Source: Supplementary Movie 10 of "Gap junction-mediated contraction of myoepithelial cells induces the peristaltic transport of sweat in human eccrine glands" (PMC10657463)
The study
The authors isolate eccrine sweat glands from fresh human skin, keep them alive in a dish, stain them and film the coiled part in 3D by confocal microscopy while adding drugs that act on the gland.

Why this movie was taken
It belongs to a set (Movies 9-11) comparing parts of the secretory duct that look different with the membrane dye CellMask Deep Red: a concertina-like pattern and a thick-striped pattern. This one is probably a close-up of the concertina-like part, but its own legend was not available. Pilocarpine (10 mM, a cholinergic agonist) is added during this set; the methods give 3 or 10 min after recording starts, and which applies here is not stated. Left: probably the original membrane signal in grey. Right: probably the colour comparison used elsewhere in the paper, with the starting image in green and the current image in magenta; overlap looks white or grey. The printed clock, read as min:s, runs from 01:14 to 51:48, about 74 s per frame. No scale bar.

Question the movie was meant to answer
Does this part of the duct move or change shape during the recording, and if so when and how?

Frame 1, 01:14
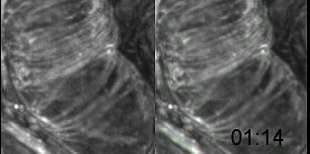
The secretory coil of a human sweat gland is a tube of secretory epithelium around a lumen, covered by contractile myoepithelial cells inside a basement membrane. In fixed human glands these cells are long and lie parallel to the tube, while nerve fibres wrap around it (PMC5479532), so their contraction should mainly shorten the tube. In the living gland, sympathetic nerves release acetylcholine. Through muscarinic receptors and calcium, it drives the secretory cells to move salt and water into the lumen and the myoepithelial cells to contract. Pilocarpine mimics that signal without the nerve. The paper's title proposes that gap junctions link the myoepithelial cells so that contraction moves sweat along peristaltically; this movie tests whether one stretch of wall moves.

CellMask marks membranes generally, so cell types must be inferred from shape. Here the wall changes character along the tube: closely packed, fine membrane ridges give way, at a notch in the outer margin, to broader dark bands separated by thin membrane lines that converge on the opposite edge. The crowded ridges run across the tube and are probably folded or shortened wall, the concertina pattern, but a bend could also crowd them.

The gland is probably still unstimulated, since the clock precedes either possible drug time. The folding is therefore probably not a response to pilocarpine. The overlay is neutral because this image serves as its own reference, so it says nothing yet about movement.

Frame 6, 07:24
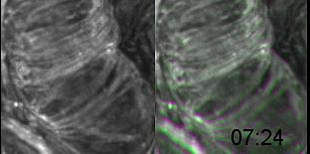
The broad-banded wall has begun to shorten along the tube, creeping toward the concertina stretch while the concertina folds barely move. The wall is about 1% shorter than at the start by 04:56 and about 5% shorter by 07:24, with almost no change in width. The dark slit narrows as the ridge on its far side approaches. The concertina stretch shortens by no more than about 1%. Stage drift or simple rotation would not bring parts of the wall closer together, so the tissue is deforming.

Shortening without narrowing is what myoepithelial cells lying along the tube would produce if they contracted (longitudinal arrangement: PMC5479532). The strand and bright spot beside the tube move in the same steps as the wall next to them rather than ahead of it, so nothing shows that a neighbour pushed first. A passive pull or a tilt of the tube remains possible, because no myoepithelial or calcium marker is present.

If pilocarpine arrived at 3 min, shortening within about two minutes fits a slow muscarinic response. If it comes at 10 min, this is spontaneous contraction or passive settling. The movie cannot yet distinguish these.

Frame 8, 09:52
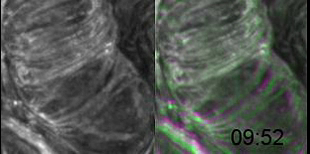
The shortening of the broad-banded wall deepens to about 8% of its starting length. The membrane ridge below the dark slit keeps moving toward the concertina stretch, while the bright spots at the notch shift inward, and the slit between them narrows visibly. Its bordering ridges travel with it, so the overlay now shows a ridge where the slit began. This wall also begins to narrow, by roughly 2%, as its outer margin is drawn in more than the opposite edge.

The concertina stretch, nearly still until now, joins in weakly: its outer margin moves inward at the notch, and it becomes about 1 to 2% shorter and narrower, too little to see as tighter ridges. The folds may resist further shortening because they are already compressed, though that is a guess.

Sustained shortening of myoepithelial cells along the tube explains this pattern well; a pull from outside or tilting could mimic it. The motion builds over minutes with no twitch or travelling wave. If pilocarpine came at 10 min, all of this still precedes it and would be spontaneous or passive.

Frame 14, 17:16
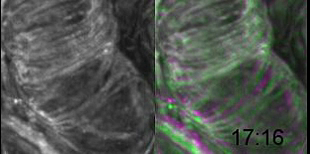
The wall makes its last large contraction step and then holds. Between 09:52 and 11:06 the whole stretch is drawn inward, the concertina folds moving about twice as far as in the preceding interval. The broad-banded wall reaches about 10% shortening by 12:20, is also about 3 to 4% narrower, and stays there to 17:16. The slit and its ridges move clearly in that first step, then nearly stop. The outer margin starts to drift slowly back outward, while the bright spot beside the tube continues inward.

The step falls where the later pilocarpine time would lie. In the wide-field companion recording (Movie 9), a neighbouring coil shrinks abruptly between 09:52 and 12:20, while a neighbouring tube with a polygonal cell pattern, probably duct, does not shrink. That tissue-specific response fits contracting secretory coil better than drift, although disturbance from adding the drug could contribute.

This stretch had already shortened by about 8% before 10 min, so a drug given then could only have completed the contraction; a drug given at 3 min could have driven all of it. Holding the short length fits a tonic myoepithelial contraction. No wave or relaxation cycle passes along the wall.

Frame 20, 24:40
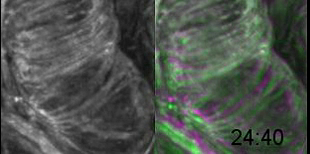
The broad-banded wall holds its contraction, still 9 to 10% shorter than at the start, without a twitch or travelling wave. The bright spot beside the tube and the neighbouring bright wall segment advance slightly in small steps. The slit and its ridges hold their spacing to each other, but drift a little back toward the outer margin.

The concertina stretch is drawn in slightly more along its edge opposite the notch, where the overlay fringes strengthen, and is now about 2% shorter than at the start, near the limit of what can be resolved. The outer margin of the broad-banded wall returns to its starting line or just beyond it. The opposite edge has moved inward further, so the tube remains about 3% narrower even though it has shifted sideways. Part of the small movement around 24:40 is shared by the whole preparation.

A held shortening more than 14 minutes after even the later possible drug time fits tonic myoepithelial contraction. Elastic resistance from the surrounding tissue could account for the slow sideways shift. The membrane dye alone cannot separate active tension from wall that is passively held short.

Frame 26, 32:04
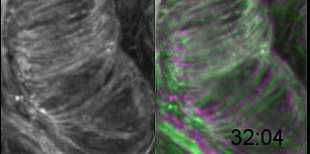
The contraction persists with little change while the tube shifts sideways. The broad-banded wall is still about 9% shorter than at the start, at most slightly longer than at 24:40, and the slit remains narrower than it began. The bright spot beside the tube edges further toward the concertina stretch until about 27:08, then almost stops.

The outer margin of the broad-banded wall, and that of the concertina stretch, now lies just outside its starting line, while the opposite edge has moved the same way. Both edges do not move equally: at the broad bands the opposite edge has travelled further, so this stretch is still a few per cent narrower. A sideways shift therefore lies on top of the contraction and does not argue against it. Part of that shift occurs across the whole preparation in the wide-field companion recording, so it is partly stage or whole-tissue movement.

Slowly relaxing cells, or recoil of the tissue around them, could explain the rest. No peristaltic wave is visible. The stretch behaves like wall held short for many minutes rather than one that pulses.

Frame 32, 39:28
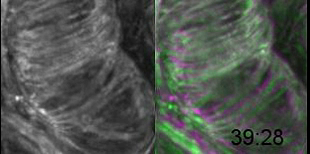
The wall is nearly at rest in its shortened state. From 32:04 to 39:28 the bright spot beside the tube, the notch, the slit and the concertina ridges almost hold their positions, and the overlay fringes keep nearly the same pattern and width. The broad-banded wall is still about 8 to 9% shorter than at the start, so the tissue neither advances further nor springs clearly back. Small differences in the sharpness of the fine membranes among the broad bands are within flicker or a slight focus change.

Pilocarpine, unlike acetylcholine, is not broken down by cholinesterase, so unless it was washed out the muscarinic drive should persist. Myoepithelial cells holding steady tension would keep the wall short in this way. Any relaxation through receptor desensitisation or falling calcium is too small to establish here, and wall or surrounding tissue that has set into its new shape could also hold it. No pulse or peristaltic wave passes through at this sampling rate; the image at 37:00 is repeated and the one near 35:48 is absent, so brief twitches could be missed, especially there.

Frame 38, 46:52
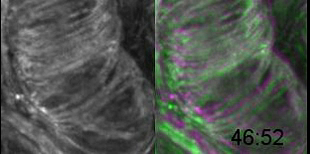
The broad-banded wall may be beginning to lengthen again: its shortening falls from about 8% to about 7% of the starting length, a small change that is close to the measurement error. The slit stays open between its ridges and the concertina stretch keeps its slight compression. Slow myoepithelial relaxation, or elastic recoil of the tissue, would look like this, but the change is too small to choose.

The bright spot beside the tube, the bright wall segment, the notch and the outer margins also creep a little further in the direction of the concertina stretch, mainly between about 40:42 and 44:24, then nearly hold to 46:52. In the wide-field companion recording much of this movement is shared by the whole preparation, so it is mainly stage or whole-tissue drift rather than a renewed contraction. The strengthened fringe along the outer margin should be read the same way.

More than 36 minutes after even the later possible drug time, this stretch has shown one slow, sustained shortening and no resolvable wave.

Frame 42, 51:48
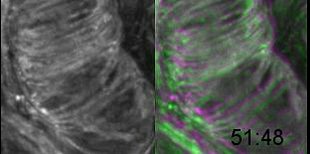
The broad-banded wall goes on lengthening slowly, so its contraction has partly relaxed. Its shortening, about 7% at 46:52, is about 6% by 51:48. The slit is visibly wider than at its narrowest, and the fringe along it weakens as its bordering ridge comes nearer its starting place. The concertina folds keep their slight compression. Myoepithelial relaxation, through receptor desensitisation or falling calcium, would explain the lengthening; elastic recoil or a tilt of the tube could also contribute.

The bright spot beside the tube and the bright wall segment slip back a little from soon after 46:52, but the whole preparation does the same in the wide-field companion recording, so that step is drift and not a local response.

Over the whole recording, the broad-banded wall shortened by about 10%, from about 04:56 to 12:20, held that length for more than ten minutes, then recovered slowly and incompletely. The concertina pattern was present from the start and shortened far less. This is probably one slow tonic contraction of longitudinal myoepithelial cells, not simple transport of the wall. No peristaltic wave was resolved here, which says nothing against peristalsis elsewhere in the coil.

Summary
In the sweat gland's secretory coil, acetylcholine or pilocarpine acts on muscarinic receptors, raising calcium. Secretory cells then release fluid into the lumen while the surrounding myoepithelial cells contract. These cells lie lengthwise along the tube in fixed human glands (PMC5479532), so contraction should mainly shorten it. Gap junctions are proposed to spread that contraction.

Here, closely packed membrane ridges (the concertina pattern) meet broader bands at a notch in the wall, already at 01:14. From about 04:56 the broad-banded wall shortened along the tube: by about 5% at 07:24, 8% at 09:52 and 10% at 12:20, with 3 to 4% narrowing. It held to about 24:40, eased only slightly by 39:28, and remained about 6% short at 51:48. The concertina stretch shortened only a few per cent. A slow sideways shift, partly shared by the whole preparation, was added to this.

This is probably one slow, tonic myoepithelial contraction followed by partial relaxation; outside pulling or tilt could contribute. No twitch or travelling wave was resolved.

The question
Yes, this part moves and changes shape. The broad-banded wall shortens mostly between 04:56 and 12:20, with its fastest closing around 06:10–08:38 and a last inward step of the whole stretch at 09:52–11:06; it then holds and slowly lengthens. Drift cannot explain parts of the wall coming closer together. In the wide-field companion recording (Movie 9), another coil shrinks abruptly between 09:52 and 12:20 while a neighbouring tube with a polygonal cell pattern, probably duct, does not.

The trigger stays open. A drug at 3 min would fit this stretch's onset; a drug at 10 min would fit the abrupt step but not the earlier 8% shortening. This movie has no untreated control, calcium signal or myoepithelial label. Contractions shorter than about 74 s, or outside the imaged depth, could be missed.

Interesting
1. The broad-banded wall shortens about 10% while the adjoining concertina folds shorten only about 2% by 12:20. The folds may already be compressed, or their cells may respond less; nerve fibres wrapping the tube could also contribute to the pattern. The difference is clear, its cause uncertain. Label α-smooth muscle actin and nerve fibres, and reconstruct the tube in 3D.

2. This stretch starts shortening about five minutes before a neighbouring coil in Movie 9 contracts abruptly. Segments may have separate onsets, through spontaneous activity or uneven drug access, rather than one shared signal. The timing is fairly certain; the cause is a guess. Repeat with calcium imaging, a marked drug time, atropine and a gap junction blocker.

3. The strand beside the tube moves with the adjacent wall, with no visible lead, and dims gradually. Movie 9 shows it as part of a branching network between the coils, perhaps a blood vessel, since vessels run parallel to the tubules (PMC5479532). It may be towed by the contracting wall; dimming could be loss of dye signal or focus. Label CD31, then cut the strand with a laser and measure wall recoil.

